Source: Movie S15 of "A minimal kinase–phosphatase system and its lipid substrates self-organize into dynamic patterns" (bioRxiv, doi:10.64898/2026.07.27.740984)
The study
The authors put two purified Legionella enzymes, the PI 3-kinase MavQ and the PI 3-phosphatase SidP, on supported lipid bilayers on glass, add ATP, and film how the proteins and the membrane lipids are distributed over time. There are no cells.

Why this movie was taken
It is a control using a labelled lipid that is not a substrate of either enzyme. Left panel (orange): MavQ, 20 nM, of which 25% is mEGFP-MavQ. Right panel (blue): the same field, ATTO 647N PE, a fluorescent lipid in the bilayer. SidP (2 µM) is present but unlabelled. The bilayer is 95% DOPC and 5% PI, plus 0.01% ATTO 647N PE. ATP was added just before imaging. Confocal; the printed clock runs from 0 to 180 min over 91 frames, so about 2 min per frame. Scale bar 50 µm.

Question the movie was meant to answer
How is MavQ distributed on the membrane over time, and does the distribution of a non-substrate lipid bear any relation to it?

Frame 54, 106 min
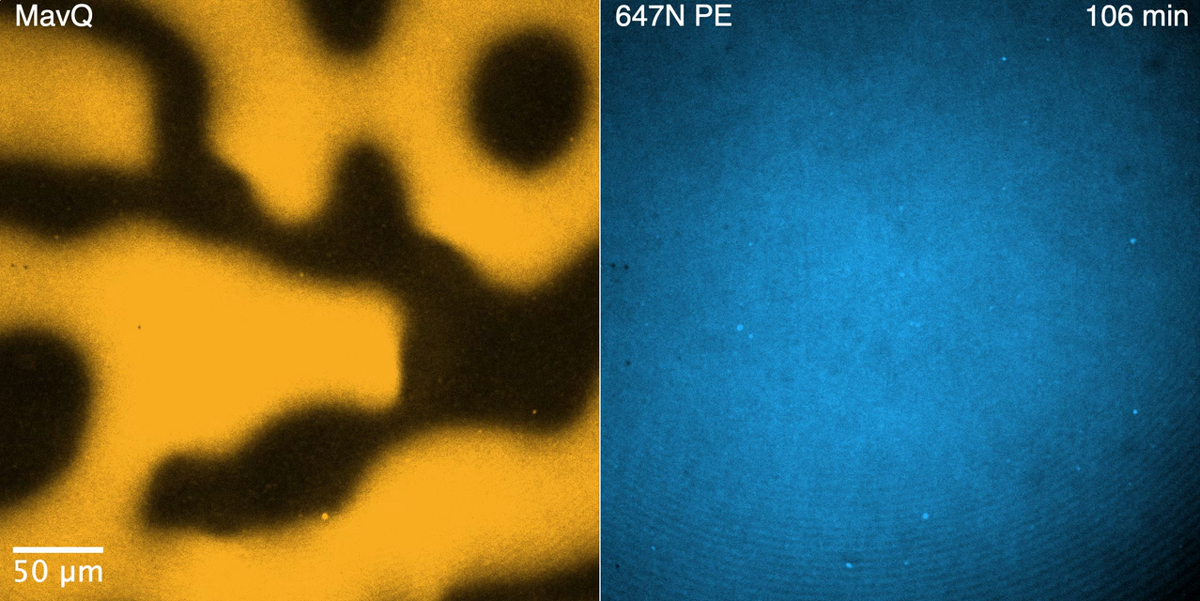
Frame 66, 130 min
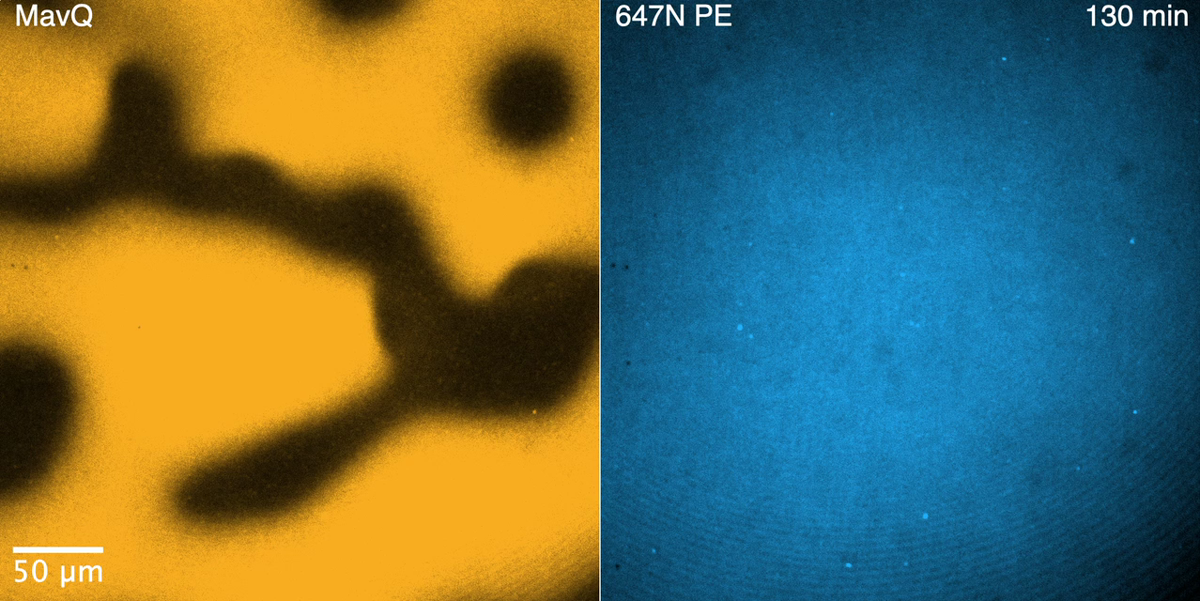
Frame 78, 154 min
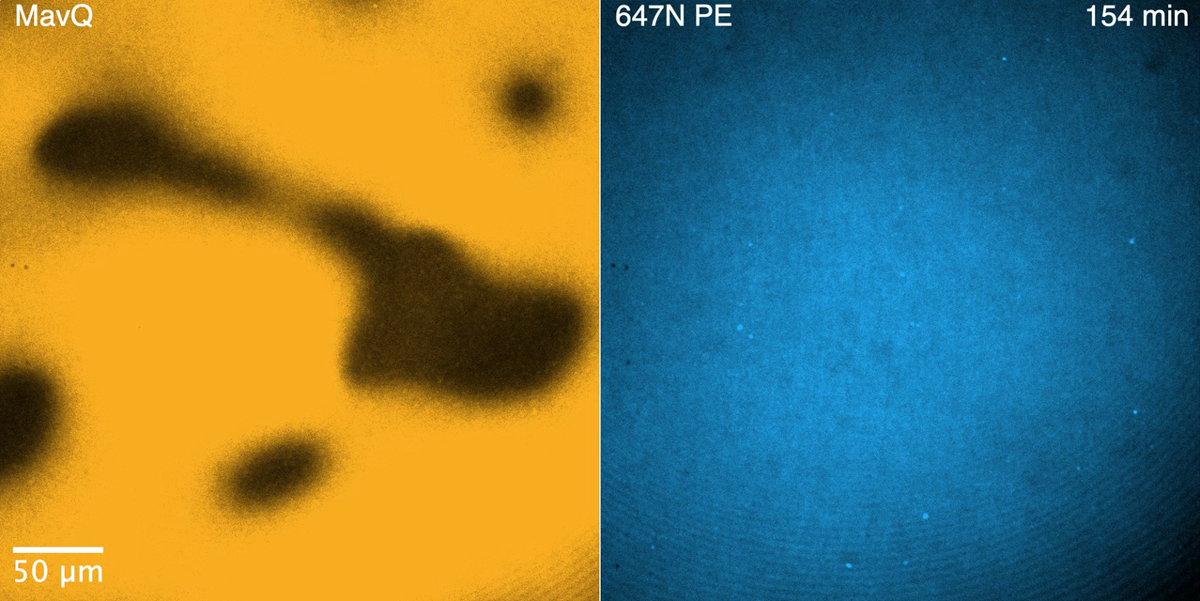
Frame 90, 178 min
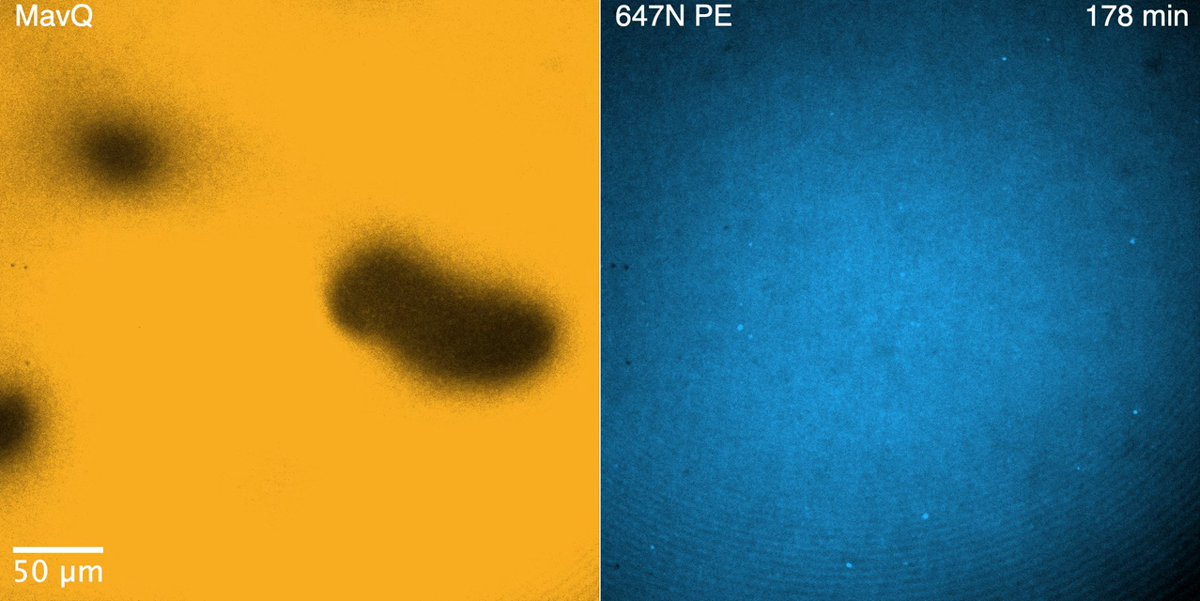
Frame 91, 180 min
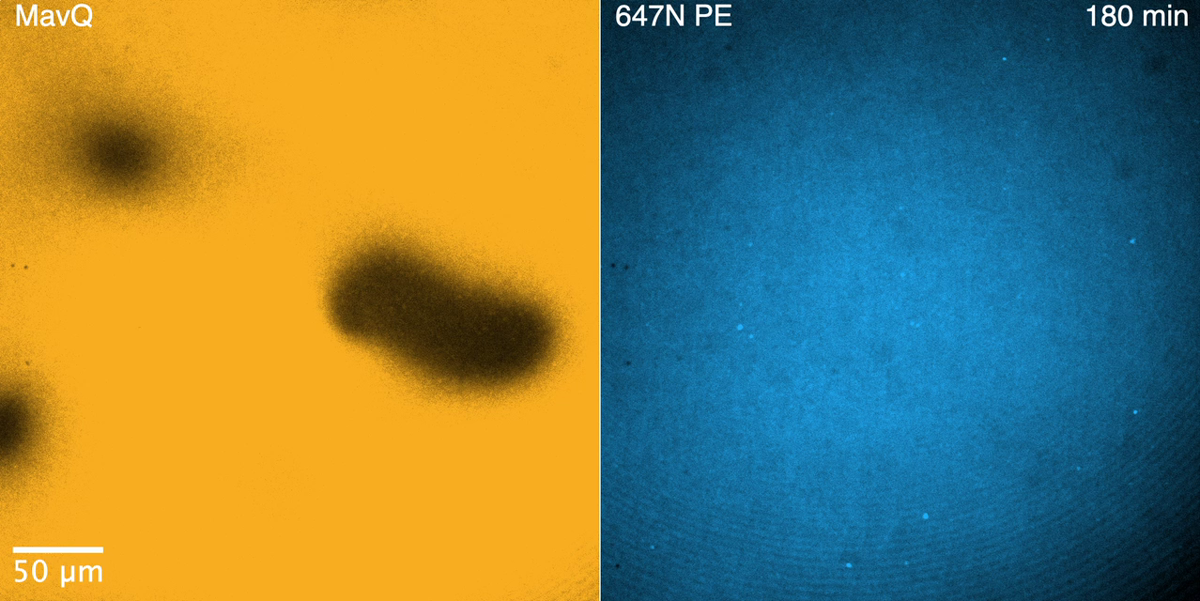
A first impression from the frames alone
Clearing segments may be one recurrent wave circulating around the bare region, not separate local events. Seen: sharp, retreating MavQ edges move along the central body's upper margin, down its end face and onto its underside, while on the hanging lobes they move right to left. Relative to the bare membrane these have the same sense of rotation. From about 132 to 160 min a scallop slides along the upper margin of the largest island toward the central body at roughly 2 µm/min. It reaches the corner shortly before a sharp segment appears on the end face at about 166 min and slides down. Inference: the third end-face passage may be the upper-margin segment turning the corner, so the roughly 30 min recurrence would reflect travel time around a bare core, as in a rotating wave held on a hole. The earlier notes assumed a new segment and a local reloading cycle. The margin blurs near 162 min, so continuity is not proven, and the upper-left zone's segment runs the opposite way.

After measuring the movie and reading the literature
Clearing edges travel, but do not circulate once-around
Short stretches where the protein layer sharply retreats do slide along the borders of bare membrane, but of three passages over one protein lobe's end only the first was seen sliding in along the border, so a single wave circling the bare patch is not supported.

Two tests are missing and come first: the period was not compared across islands of different perimeter, and bare holes in other movies were not unwrapped. What follows is about one region of one movie.

As MavQ spreads over the bilayer, the remaining bare membrane does not simply close. Most of its border advances with a soft edge, while short stretches retreat with a steep one. This is seen: retreating contour is about 1.7 times steeper, the field is still to 0.2 px, and movie S14 shows the same asymmetry. The stretches glide at 1.7-2.5 um/min along the paths the first reader described.

The proposal was one wave circling the bare region. I ran the reader's own test on three passages over the end of the central MavQ body. The first did come along the upper margin and turn the tip. The second appears at the tip at 118-122 min while the margin upstream advances, preceded only by a faint near-stationary zone at the tip. At the third, the upper-margin segment and the new end-face segment retreat together at 156-158 min, 74-88 um apart along the border, with advancing margin between. The older one fades just short of the corner, and the contour was reset by pinching there minutes before, so a hand-over through the blurred tip is unlikely rather than impossible. One turn would need over 120 min; the recurrence is 36-42 min, from two intervals. A radial kymograph of a MavQ spot in movie S7 does show steady circulation, 8.5 degrees per minute.

The shared sense of rotation is partial. At 80-120 min fifteen tracks run counter-clockwise and ten clockwise, and both banks of the lower corridor run left. After 120 min all five remaining tracks are counter-clockwise, which favours the reader. A leftward heading, 23 of 27 tracks at 80-120 min and already present at 20-50 min, would explain both. In late S14 that leftward bias is absent, 10 left and 10 right, so it is no general rule and its origin is open.

The simplest account is that these are slowing backs of the earlier waves, surviving and re-starting locally on the margins. That is inferred. Both later onsets coincide with a segment dying on the facing bank, but the shuffle test is marginal (p 0.07 and 0.05), so this is only a lead.

The preprint already shows rotating wavy edges on MavQ spots and edge fluctuations in its model. What is left is a further instance of that behaviour on bare holes, without the circulation proposed.

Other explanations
(a) One wave circulating along the contour: 5%; 1 of 3 passages turns the tip, 0 of 2 later ones is traced along the border, and a full turn is too slow.
(b) Several-armed train round the bare region, recurrence set by arm spacing: 10%; fits 5/5 late tracks, but not 10 clockwise tracks at 80-120 min nor the second passage without an upstream segment. The region leaves the frame before pinch-off, so arms outside it are unseen.
(c) Retreat passed across the narrow bare strip: 12%; 2 of 2 later onsets coincide with a segment dying 62 and 32 um away, but against shuffled times p is 0.07 (S15) and 0.05 (S14), with some pairs probably tracker breaks.
(d) Third onset triggered by neck pinching at 152-158 min: possible for 1 of 2; no pinch was noticed at the second.
(e) Lab-frame flow, gradient or tilt behind the leftward bias: not excluded. Stage drift excluded.
(f) Display artefact: unlikely; onsets hold at levels 90-200, but gradients inside dense MavQ are clipped.

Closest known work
Nearest: the source preprint PMC13483921 (opened by DOI, in passages), Fig. S4C: rotating wavy edges of MavQ spots. Same edge phenomenon, opposite geometry (dense island in bare membrane, 1% PI). My kymograph of such a spot in S7 gives a three-lobed mode turning 8.5 deg/min (fit from 140 min; phase near linear from 80 to 180 min).
PMC5481797 (opened in passages): circular dorsal ruffles as counter-propagating fronts in a mass-conserving bistable model, with spirals; actin in cells, no segments gliding on a hole.
PMC8479871 (opened in passages): PIP3 waves guided and pinned by the contact perimeter of Dictyostelium; a fixed geometric edge.
PMC5217063 (abstract only): Min spiral rotation in chambers. Ref. 15 of the preprint (active-emulsion capillary waves): not opened.
Left as new: only the description of travelling, locally re-starting retreat segments on shrinking bare regions at 5% PI.

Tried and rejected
Single circulating wave; common handedness (15, 16); stage drift (38); single-threshold effect (6, 38). Cross-strip hand-over: marginal (33), not claimed. Not run: period against perimeter; S23 was only viewed (39) and shows early patches in corrals, not late bare islands. Not run: unwrapping of bare holes in S13 or S14. The S7 control used a radial kymograph, related to but not identical with the contour-velocity kymograph. The linker breaks tracks, so births and deaths are approximate.

